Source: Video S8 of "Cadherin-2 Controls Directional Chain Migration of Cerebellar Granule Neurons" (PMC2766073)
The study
The authors film cerebellar granule cells, which arise at the upper rhombic lip (URL), in live zebrafish embryos and test what the adhesion molecule Cadherin-2 does in them. Cadherin-2 mutants (parachute, pac-/-) are injected with cadherin-2 mRNA at the one-cell stage so that the early neural tube forms; the protein is largely gone by 48 hpf (these are called pac-/-R).

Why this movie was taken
It is part of a transplantation test. Cells from gata1:GFP/pac-/-R donors were placed at about 4 hpf into unlabelled wild-type hosts. GFP marks the donor granule cells. Dorsal view, one cerebellar lobe, confocal time-lapse shown as maximum projections. The opening frame is a grey image labelled 55 hpf, with a dashed line for the midbrain-hindbrain boundary (MHB) and a solid line for the URL. The closing frame shows coloured tracks on black, apparently one colour per traced cell. Frame interval and scale are not given.

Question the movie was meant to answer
How do granule cells from Cadherin-2-deficient donors move when they are in a wild-type cerebellum?

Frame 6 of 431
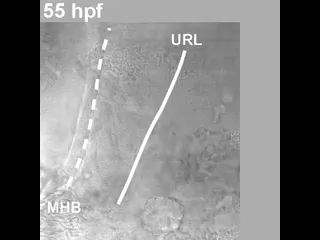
The cerebellar lobe here lies between its germinal zone, the upper rhombic lip (URL), and its anterior border, the midbrain-hindbrain boundary (MHB). In zebrafish, granule cells born at the URL migrate toward the MHB without glial guides, touching one another in chains that Cadherin-2 holds together [PMC10368569]. Cadherin-2 binds the same protein on neighbouring cells and couples through catenins to actin, so it could give a migrating cell both grip and a sense of direction from its neighbours.

The chimera separates two possibilities. The host neuroepithelium and host granule cells keep Cadherin-2, while the GFP donor cells have largely lost it by this age. If the donors need the protein themselves, a normal environment should not rescue them, and they might wander, stall or turn back. If the surroundings matter most, they should travel to the MHB normally.

At 55 hpf the lobe appears as continuous tissue between the two marked boundaries, as expected of a mostly wild-type host; this says little about how well the injected mRNA rescued the donors' early development. This transmitted-light view does not show the GFP, so the donor cells' number, position and movement are still unknown.

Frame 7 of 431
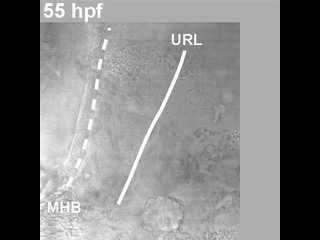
The cerebellar lobe has not visibly changed: the tissue between the URL and the MHB keeps the same shape and the label still reads 55 hpf. The faint rounded outline that becomes clearer behind the URL reflects a sharper rendering of what looks like the same still image, so it is not a cell arriving or rounding up. No granule cell migration can be read from this interval, and the GFP donor cells remain unseen.

By 55 hpf those donor cells should be about seven hours past the stage when the rescuing Cadherin-2 is largely gone, so the movements to come should mainly test migration without it.

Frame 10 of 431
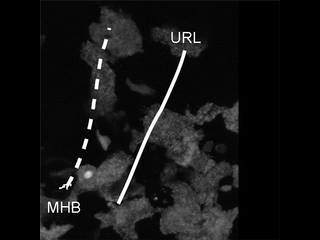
Donor-derived cells now show themselves because the view has switched to GFP, so their sudden appearance isn't a biological change. Two compact cells lie in the cerebellar territory between the URL and the MHB, one spindle-shaped along the URL-to-MHB axis and one with a tapered process running obliquely, more along the MHB than straight at it. They are the best candidates for granule cells lacking Cadherin-2. If so, some donor cells have already left the lip, and their elongated shapes suggest they can polarize. One still view can't tell where either is heading.

The broad, dim, ragged-edged patches are much larger than these cells and cross both boundaries. They are probably flattened surface cells of donor origin, perhaps skin, projected onto the brain, so they shouldn't be counted as migrating neurons. The small bright spot near the MHB could be a rounded cell or debris. The two compact cells look separated from each other, but unlabelled host neighbours may surround them, able to offer Cadherin-2 that the donors largely cannot match.

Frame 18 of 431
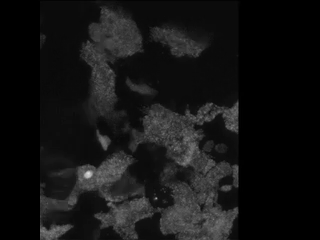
The donor cells show no measurable migration over this interval. The spindle-shaped cell and the tapered cell keep their positions, outlines and processes, and the flat, probably superficial patches haven't shifted either. This may still be the same time point with the boundary lines removed, so the stillness can't be read as stalling caused by loss of Cadherin-2.

The two candidate granule cells are not oriented alike, one along the URL-to-MHB axis and the other oblique to it. Shape alone doesn't give a cell's heading, because a process can probe sideways or trail behind.

With the URL line gone, a dim, wedge-shaped donor profile is clearer just anterior to the lip, touching a broad patch in projection. It could be a deeper granule cell near its origin or a lobe of the overlying cell; independent movement would separate these.

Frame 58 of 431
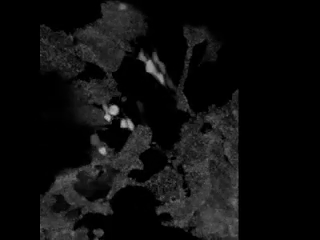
The donor granule cells are motile and shape-changing, but they show little shared progress toward the MHB. The spindle resolves into two bodies lying end to end. One rounds into a near-sphere, then stretches out again with no extra cell appearing, so this rounding was probably a brief loss of traction and not division. More cells then pack beside it and the group turns obliquely away from the URL-to-MHB axis. The tapered cell lengthens, then gives way to two bodies, either through division or because an overlapping cell slides out, and one of these ends up rounded. A dimmer cell on their URL side brightens and closes the gap, moving largely along the MHB. One compact cell apart from both groups does otherwise: it travels two to three cell diameters toward the MHB while the broad patches around it hardly shift.

These contacts suggest that donor cells can still touch one another with little Cadherin-2, so what may be missing is directional guidance rather than all adhesion. Compact cells brighten relative to the broad patches, so gata1:GFP is probably rising as more cells differentiate, although cells moving up from depth could contribute. The broad cells thin into strands, so they are actively remodelling, not static cover.

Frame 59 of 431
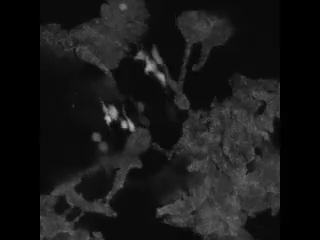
The rounded donor granule cells have regained polarized shapes without advancing clearly toward the MHB. The cell that was nearly spherical is now irregular, with a fine process beside it, and one of the paired cells next to the broad patch carries a thin process pointing much the same way. With no clear increase in cell number, this weakens the division idea in my last note. A temporary loss of traction followed by renewed probing fits better, suggesting that cells short of Cadherin-2 can still build protrusions, probably through actin. The elongated group keeps its place and oblique axis.

The wider field and abrupt changes elsewhere suggest a break or reset in imaging, so the speed of this reshaping can't be judged. The apparent growth of the large sheet mostly reflects newly included tissue, and the dim rounded cells between the two groups may simply have entered the imaged depth.

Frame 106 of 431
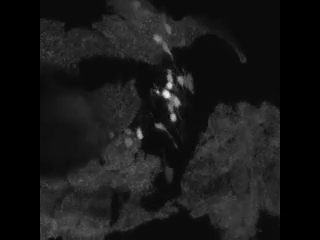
The donor granule cells are now actively migrating, but in opposed directions. One leaves the small group beside the broad patch and runs about three cell lengths toward the MHB and the lateral end of the lobe, comes to rest over a patch near where that boundary lay, then fades, probably by sinking out of the imaged depth. Another runs almost straight along the far flank of the oblique group toward the lateral end, and other slender cells spread the same way. Against them, a bright cell extends a process to the oblique group, stretches along it and joins the cluster, and an outlying cell shifts modestly behind a long process pointing away from the MHB.

Polarity and traction therefore persist while headings differ, and some headings look like the normal route. Low Cadherin-2 evidently doesn't abolish contact-making, though residual protein, other adhesion molecules or unseen host cells could provide the grip. The surrounding tissue shifts slightly too, so part of the cluster's displacement may be passive.

More compact cells are visible, through division, rising GFP or entry into the imaged depth. The broad cells keep withdrawing and extending strands and coalescing into sheets, which supports their being a separate, probably superficial population.

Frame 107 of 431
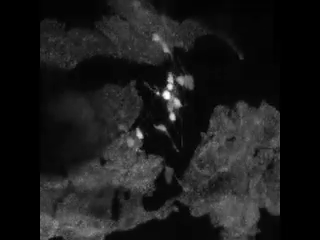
The donor granule cells hold their places in this step, probably about twelve minutes if the recording is evenly spaced. The packed cells, the neighbouring pair and the outlying cell stay where they were, and the outlying cell keeps its long process without measurable advance. A thin process on the cluster's MHB-facing flank looks longer and points away from the outlying cell's, so the cells still lack a common heading, but the whole image brightens sharply here and could make a faint tip newly visible.

One step can't show whether such probing becomes sustained migration. The broad sheet's edges and internal gaps change abruptly, fitting a remodelling superficial layer, though its brightening is shared by the whole view and partly reflects the imaging.

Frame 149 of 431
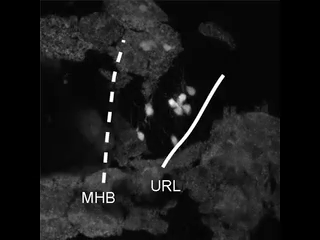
The donor granule cells are now travelling, but without a common route to the MHB. The outlying cell moves toward the URL behind its long process, then slows, shortens and ends beside the lip. That supports the leading-process reading, and with the boundaries marked, its heading proves to be backward. The brightest cell of the cluster sends a process toward the MHB and stands apart for about three hours, then withdraws it and rejoins. A stream of spindle-shaped cells leaves the cluster the other way and gathers under the broad patch at the lateral end, where two or three remain. At mid-lobe, two slender cells emerge beside a compact one that hardly moves. They come together, and one slender body then runs about three cell lengths along the MHB direction, with processes at both ends.

The cluster tightens into a rosette of cells meeting at a shared centre, still nearer the URL. Motility and contact therefore persist, and some cells take a lateral route, but the population doesn't share it despite a wild-type host, as expected if granule cells need their own Cadherin-2. Probably contacts form but fail to bias traction forward; residual Cadherin-2 or other adhesion molecules could hold the rosette together.

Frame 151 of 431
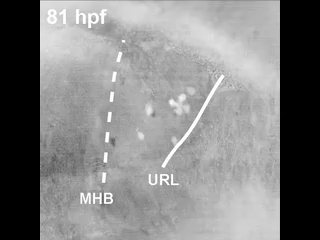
The donor granule cells don't move in this interval, but the clock now reads 81 hpf, so the recording has run for about 26 hours. Their persisting outlines match the preceding GFP view, with the rosette and its flanking cell still in the URL half, the backward-moving cell still beside the lip, and two compact cells only slightly past midway. The bodies under the lateral patch are barely visible here; in the GFP view the foremost lay two to three cell diameters from the MHB.

The surrounding, mostly host tissue still looks continuous between the boundaries, with no gap blocking the path. With that much time and an intact lobe, none of the visible cells sits at the MHB, although one had run close to it earlier and then faded. Because they did extend processes and move, simple immobility or lack of time is a poor explanation. A requirement for their own Cadherin-2 in directing movement fits better, though a wild-type-donor control is needed to exclude effects of transplantation or incomplete early rescue.

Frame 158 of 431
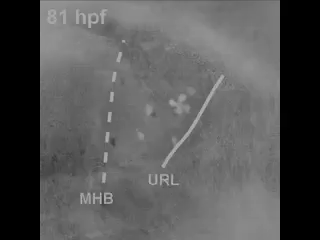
The donor granule cells do not move or change shape in this interval. The whole 81 hpf view dims evenly, boundary lines and label included, so the weaker GFP is a fade-out and not lost expression or dying cells. The rosette, its flanking cell, the cell beside the URL and the two compact cells near mid-lobe all keep their places.

This adds nothing to the case for a cell's own need for Cadherin-2, and it limits how far the endpoint can be pushed. Only cells visible now are counted, and at least one donor cell had run toward the MHB and faded from view hours earlier, probably by sinking below the imaged depth. Final positions also hide history, because a cell lying midway could have advanced steadily, wandered or come back. Traced paths of individual cells would separate poor directional persistence from simply slow migration.

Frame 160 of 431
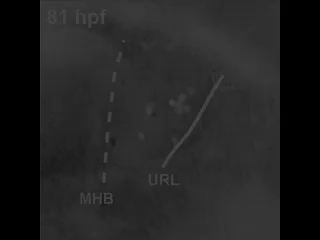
The donor granule cells neither move nor change shape here: the same 81 hpf view simply darkens further, along with its labels and boundary lines. The rosette's arms, its flanking cell, the cell beside the URL and the two mid-lobe cells all keep their places, so their softening outlines don't mean that contacts are loosening or GFP is being lost.

The endpoint therefore stands as before: despite a wild-type host, the clearly visible donor cells are spread between the lip and roughly mid-lobe, with a few more lying laterally in the last GFP view. That still fits a need for their own Cadherin-2 in keeping a heading, but it is not new evidence for it.

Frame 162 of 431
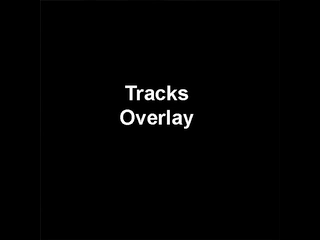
The donor granule cells are not shown here: a title card announces that the recording will be replayed with traced paths, so this interval adds nothing about their migration or their need for Cadherin-2.

The tracks can test what the final positions could not. If cells lacking Cadherin-2 keep their motility but lose their heading, their paths should be long and winding, with turns, reversals and little net gain toward the MHB. Slow but well-guided cells would instead leave short, fairly straight anterior paths. Bends shared by all the cells at once would point to tissue drift rather than to their own steering.

Paths through the rosette will deserve the most caution, because touching cells are easily swapped and a projection hides movement in depth.

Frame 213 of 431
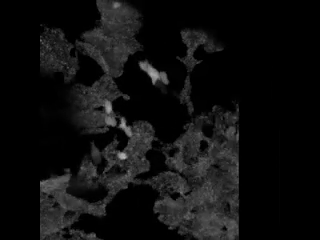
The donor granule cells here replay their early behaviour, reshaping vigorously with little directed progress; no traced paths are visible yet, so this is a second look and not independent evidence. The cell nearer the MHB stretches, narrows at a waist, then becomes two touching bodies. No rounded stage is seen before the split, which slightly favours two overlapping cells sliding apart over division, though a brief mitosis could be missed.

A fainter cell beside it brightens, rounds up, then elongates and closes the gap to the pair. Both donor groups meanwhile shift in a broadly shared direction, which probably reflects tissue growth or drift, so the closing gap is the safer sign of active migration. That cell moves mainly along the MHB and toward other donor cells, suggesting that traction and contact-seeking survive low Cadherin-2. The upper group packs side by side, held perhaps by residual Cadherin-2 or other adhesion molecules.

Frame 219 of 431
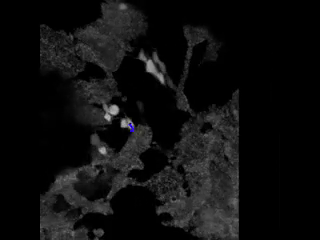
The donor granule cells keep changing shape and sliding against one another, and the first traced path shows very little net travel. One cell of the neighbouring pair withdraws into a near-sphere while its partner becomes small and irregular with a thin process. This could be mitotic rounding or lost traction, and no split is seen. The cell that had closed the gap resolves into two touching bodies. The traced one bends around its neighbour, and its path hooks within about a cell length, too short to tell wandering from a slow start.

The oblique group loosens into slender, parallel cells, and a fainter one stretches out beyond them, so they polarize along a shared local axis. A separate compact donor cell, untraced, moves more than a cell diameter toward the MHB while the nearby broad patches hardly shift, so drift can't explain its motion and at least one donor cell is heading the normal way. Actin-based motility and contact thus persist with little Cadherin-2, and perhaps only a reliable directional bias is lacking.

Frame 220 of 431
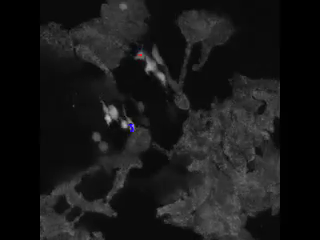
The donor granule cells round up and polarize again without making progress, in a replay of the break already seen in the first pass. The near-spherical cell becomes oval beside the same irregular partner, with no extra body, so completed division is again unlikely and a brief loss of traction fits better. The partner's thin process was already there as a short stub, and the image is now wider and clearer, so my earlier note may have overstated how much process regrowth occurred. The fine process beside the traced pair could likewise be newly resolved.

The traced cell's path has gained only a small curl and stays within about a cell length, even across this break. A second trace begins at one end of the oblique group, on a cell that still touches or nearly touches its neighbours, but has no length to read yet. Probing without net advance would fit a weak directional cue with little Cadherin-2, though normal cells might also pause this early.

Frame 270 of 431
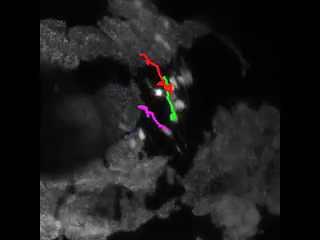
The donor granule cells now migrate substantially, each making persistent runs but on conflicting headings. Two cells of the oblique group travel down its axis, one after the other, then slow and jitter near their neighbours. A third, the outlying cell behind the long process, first turns back on itself, then sets off in much the same direction. By the boundaries marked in the first pass, that is broadly toward the URL. The cell that had only coiled in place suddenly runs nearly the opposite way, ends within about a cell diameter of where the MHB was last drawn, and fades. Another passes the cluster against the oncoming cells toward the lateral end, on an almost perfectly straight path. The boundaries themselves lie farther back at the end than at the start, so passive shift probably exaggerates the backward runs, but it can't produce opposing ones.

The cell that crosses to the cluster by an extended process stays motile until contact. Polarity and actin-based traction thus seem intact with little Cadherin-2; what probably fails is coupling to neighbours that would align headings. Contrary to my prediction, the paths are not simply winding: runs alternate with stalls. Some traces vanish while cells remain visible, so an ended track doesn't mean a dead cell.

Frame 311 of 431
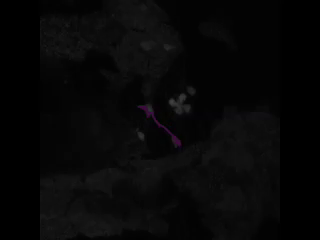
The donor granule cells still in view finish their migration mostly by gathering or stalling. The outlying cell completes its backward run toward the URL, slows, then jitters in a tight knot beside the lip. Its path shows that its final position was not a failure to leave the lip: it began farther forward and came back, fairly straight once under way, so it could hold a heading, only the wrong one.

The rosette assembles by convergence. One traced cell edges into the cluster after long jittering; another hovers on its URL side, then shifts slightly back toward the centre; and the bright cell with a process toward the MHB rejoins them. Cells arriving from different sides suggest cohesion without shared direction, perhaps through residual Cadherin-2 or other adhesion molecules. Untraced cells behave differently: several slide from the cluster to the lateral end beneath the broad patch, and one of two slender cells at mid-lobe runs about three cell lengths laterally, leaving a stationary neighbour behind.

This fits a cell's own need for Cadherin-2 in orienting migration, though only a few cells are traced and some untraced ones go laterally. The final dimming is a fade-out.

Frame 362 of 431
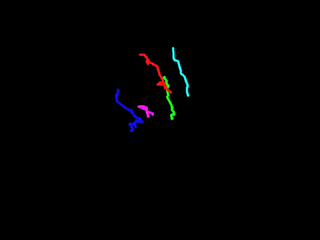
The donor granule cells, reduced to their tracks, show how runs and stalls combine: most can hold a heading for several cell lengths, but they don't share it. This replays the same cells, so it sharpens the earlier reading without adding independent evidence.

Two cells run roughly parallel toward the URL side. The rear one enters the stretch its predecessor has vacated, then jogs sideways and jitters before edging on, while the leader slows into a small hook. The cell that first coiled in place reverses into a long, nearly opposite run, and a later-traced cell also runs opposite, the straightest of all. The future backward-moving cell goes out and doubles back, and another hovers, then crosses about three cell lengths to the leader's path before its trace is dropped; that is the cell that joined the cluster by an extended process.

Traction and short-term polarity therefore survive low Cadherin-2. Probably missing is a way for contacts to stabilize each cell's front in the anterior direction, although wild-type donor tracks are needed to show how abnormal these reversals are.

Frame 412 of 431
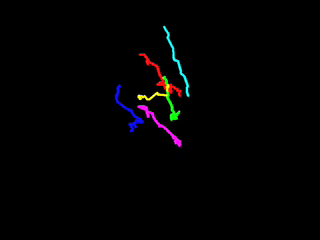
The donor granule cells finish as they travelled, with persistent runs on conflicting headings. Three of the six end in a stall. The backward-moving cell leaves its coiled start, makes its fairly straight run toward the URL, then slows until its trace thickens into a knot beside the lip. The leading cell of the parallel pair stays where it had hooked and jitters into a tight knot, while the rear cell jitters, then drifts sideways.

All six paths shown together fan out and cross, including that of the cell that crossed to the cluster. Motility and short-term polarity thus survive low Cadherin-2 in a wild-type host, while a shared anterior heading does not, which fits a cell's own need for it. Perhaps contacts no longer stabilize a consistent front.

One caution: the two cells running away from the URL lose their traces early in this stretch, while still advancing. One of them was by then about a cell diameter from the MHB as last drawn, so it can't be said that no donor cell approached that boundary.

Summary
In zebrafish, granule cells leave the URL and migrate toward the MHB in chains held together by Cadherin-2 [PMC10368569], so the movie asks whether donor cells low in Cadherin-2 can follow that route inside a wild-type lobe. The recording runs from 55 to 81 hpf, about 26 hours, in tissue that stays visibly continuous. Early on (frames 10–59, replayed at 213–220), GFP donor cells elongate, round up, repolarize and slide along one another, mostly with little net travel. Later (frames 60–149, replayed at 221–311), they make runs on conflicting headings. One comes close to the MHB and fades, others run to the lateral end of the lobe, one returns to the URL behind a leading process, and others converge into a rosette in the URL half. At 81 hpf (frames 149–160), the visible donors lie from the lip to just past mid-lobe, with two or three under a broad patch laterally, the foremost two to three cell diameters from the MHB. Six tracks fan out and cross (frame 412). The closing arrows (frames 418–431) point antero-laterally for two cells and away from the MHB for four. Protrusion, traction and contact therefore survive low Cadherin-2, while a shared heading does not. Probably contacts no longer stabilize each cell's front.

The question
Cadherin-2-deficient donor granule cells stay motile in a wild-type cerebellum but move without a common direction: they run, stall, reverse and often cluster, and a minority still go antero-laterally. The clearest evidence is in frames 270, 362, 412 and 427 (opposing tracks and arrows), 149 and 311 (return to the URL), and 151 (final positions). The control is in companion films: wild-type donors in wild-type hosts give six arrows all pointing antero-laterally (Video S7), and so do wild-type donors in Cadherin-2-deficient hosts (Video S9). Together these support a need for the cells' own Cadherin-2, as a later review also concludes [PMC10368569]; facial motor neurons show a similar autonomous need for direction [PMC5055392]. This movie alone answers how they move fairly clearly and why only partly. Only six cells are traced, two traces end mid-run, depth is projected, and the tracks include a posterior shift of the lobe that inflates backward displacement; one of the four arrows away from the MHB largely disappears as anterior-posterior progress once that is allowed for.

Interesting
1. Donor cells converge and form a rosette (frames 149, 311). Cohesion may rely on residual Cadherin-2 or another cadherin, or on unseen host cells at its centre. I am sure of the clustering, unsure of the cause. Test: label host membranes, stain for Cadherin-2 and other cadherins, then deplete candidates in donors.

2. Several cells jitter or coil, then suddenly make runs, one backward and one toward the MHB, while another takes an almost perfectly straight lateral path (frames 270, 412). Polarity may form normally but be aimed unreliably. I am fairly sure of the switching, less sure that it is abnormal. Test: image centrosomes and F-actin alongside wild-type donor cells, and compare persistence and heading after correcting for tissue shift.

3. Rounded cells repolarize without a clear increase in number (frames 26–36, 58–59, 219–220). Rounding may mean temporary loss of grip when adhesion is weak, though missed mitosis remains possible. Confidence is moderate for the first case, low for the other two, which show the same event across an imaging break. Test: follow a nuclear marker at short intervals and count rounding episodes with and without restored Cadherin-2.

